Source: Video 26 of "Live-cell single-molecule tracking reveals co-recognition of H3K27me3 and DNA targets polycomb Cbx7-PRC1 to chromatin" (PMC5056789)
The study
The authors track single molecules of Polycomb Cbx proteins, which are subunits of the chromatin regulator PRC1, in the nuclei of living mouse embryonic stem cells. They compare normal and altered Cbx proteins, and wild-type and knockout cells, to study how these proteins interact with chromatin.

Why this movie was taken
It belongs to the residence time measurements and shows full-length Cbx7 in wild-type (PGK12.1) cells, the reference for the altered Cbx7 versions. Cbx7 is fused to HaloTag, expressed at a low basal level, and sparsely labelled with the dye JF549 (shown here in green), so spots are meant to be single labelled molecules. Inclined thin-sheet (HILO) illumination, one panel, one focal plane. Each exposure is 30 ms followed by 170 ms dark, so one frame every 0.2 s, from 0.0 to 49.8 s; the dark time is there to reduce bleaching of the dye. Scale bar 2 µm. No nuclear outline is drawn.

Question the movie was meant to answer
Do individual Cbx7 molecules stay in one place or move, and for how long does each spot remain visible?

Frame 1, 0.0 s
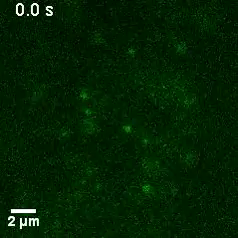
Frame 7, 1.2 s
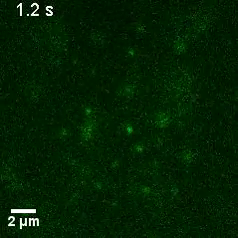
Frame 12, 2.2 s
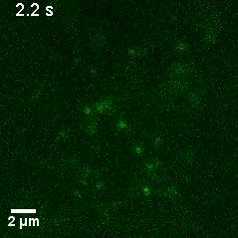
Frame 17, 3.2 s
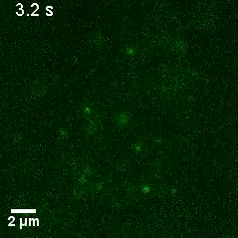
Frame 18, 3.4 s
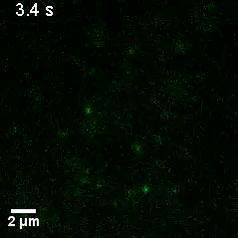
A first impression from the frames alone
One lower-right place is occupied again and again across the movie. Seen: a weak, often blurred signal lies at nearly the same place (about 0.2-0.3 µm) at 0.0, 1.2, 18.4, 25.6, 34.0, 38.8-42.6, 45.2-46.8 and 49.2 s, and is not evident in several sampled frames between, such as 2.8, 8.4 and 21.2 s. The notes treated it only as a hold of about 6 s late in the movie. Inference: different Cbx7 molecules may revisit a preferred target, such as a Polycomb-rich locus, or one bound molecule near the focal limit may fade in and out. Repeated use of one site would report target occupancy, which single-spot lifetimes do not.

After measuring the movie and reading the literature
One flickering spot never goes dark
A faint spot that seems to vanish and return at one place in one stem-cell nucleus never goes fully dark, and its largest changes coincide with focus changes, so it gives no good evidence that different Cbx7 molecules keep landing there, although an added molecule is not excluded.

Not testable here: depth, molecule number and molecule identity. The test that came out against my reading: light at the site is not constant. In 2 of 3 main bright periods it is 2.5-3 times the gap level, so an added molecule is possible. The cause below is therefore an inference about one site in one nucleus.

The reader saw a weak spot come and go and suggested that different Cbx7 molecules revisit a preferred target. The place is real: after sideways drift is removed, the sharp intervals share a centre to about 0.1 µm. But it does not empty. None of 242 nine-frame windows reaches background, while all 24 nearby control places do. An artificial spot with the reader's on/off pattern gives gaps of about zero; the real gaps read 3.6 and 6.0. What remains in the first gap is a broad disc on the same centre; in two later gaps the centre is about 1 pixel off. Continuous low signal that follows focus is what the reader said would refute revisiting. The first half is met; the second only in part.

Focus did move: a blur ring 11 µm away collapses and reopens, and two other objects sharpen with it at frame 81. The site's four largest brightness steps each match a step of the same sign in distant objects, but the next three do not: 4 of 7, p = 0.053 (choices made after viewing). Correlation with in-plane spots is significant (p = 0.019), three other indices are not (0.07-0.26), and step synchrony nearly vanishes outside two intervals. Focus explains the main fades better than the small ones. Two short, broad brightenings look like blurred passing molecules.

I put a persistent source fading with focus at 65%, an added emitter at 22%, and repeated revisits at 8%. Several bright periods at one place also occur in 4 of 5 other movies, including the Cbx7 form lacking both targeting motifs, so that count does not report Polycomb targeting. However, 11 of 37 gaps there look nearly dark. Revisiting elsewhere was not ruled out.

The residence-time figures (4, 5, 7 and their supplements) show pooled dwell times, not sites. Tracks close one-frame gaps, so a source fading with focus would be split; I did not test the effect on 7.3 s. The nearest opened paper, Spot-On, describes focus loss and repeat counting for diffusing molecules. Only this stationary example is left as new, and it is mainly technical.

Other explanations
(1) Persistent dim source plus an additional emitter at the same place in the first and/or last bright period: about 22%. For: 2 of 3 main periods have 2.5-3 times the gap light. Against: the late rise takes several frames without a clean step and overlaps a focus change in B and ring while in-plane spot G falls. Not excluded.
(2) Different molecules repeatedly revisiting a Polycomb target, with an unrelated blurred haze filling the gaps: about 8%. For: the gap centroid is 1-1.3 px off in 2 of 3 gaps. Against: 0 of 242 windows dark; recurrence by the same count also occurs in ΔCD-ATL (20 pairs, null 3.8), as in wild type (27, null 1.5). That count cannot separate re-detection from revisits.
(3) Dye blinking: about 3%. Against: signal remains in all gaps and width changes.
(4) Noise or compression: about 2%. Site mean is in the top 2.4% of grid positions.
Additional, not exclusive: the two short brightenings (51-57, 162-173; 2 of 2 unmatched by focus steps) are broad, sigma 5-8 px, and fit passing blurred molecules; this cause is inferred.

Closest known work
Nearest opened: PMC5809147 (Spot-On, passages). Same: 2D tracking of 3D motion loses molecules from focus, and one diffusing molecule can yield several trajectories. Differs: it treats bound molecules as staying in focus until they bleach; here one stationary source appears to fade with axial drift. What is left as new: only this single example, of technical interest.
PMC7873255 (RING1B tracking, mouse ES cells, passages opened). Same: spots lasting 100 s or more are known for PRC1; target occupancy is low. Differs: other subunit; no site-recurrence measurement in the passages read.
Not opened (abstracts only): PMC5970213 (Cbx7 residence and search time); PMC11042322 (Zelda hubs raise binding frequency).
PMC5482060: opened by keyword, no matching passage.

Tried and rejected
- Position (189,173) was wrong (panel title offset); corrected to (189,157) from the mean image.
- A single focus index does not explain the whole trace.
- Constant total light under defocus: failed for 2 of 3 main bright periods.
- Recurrence count: above jittered chance in 5 of 6 movies, main included, but counts re-detections too; other movies were not drift-corrected in a check.
- In a check, 9 of 9 gaps in this movie stay at 3.6 or above, yet 11 of 37 gaps in the four other movies with such places read below 1.5. So some near-dark gaps followed by a return exist there (e.g. video 33: (195,93), (196,147)); not followed up, and chance, focus and true revisits were not separated. This goes against any general dismissal of revisits.
- Duplicate frames: none; frame 18 is darker.

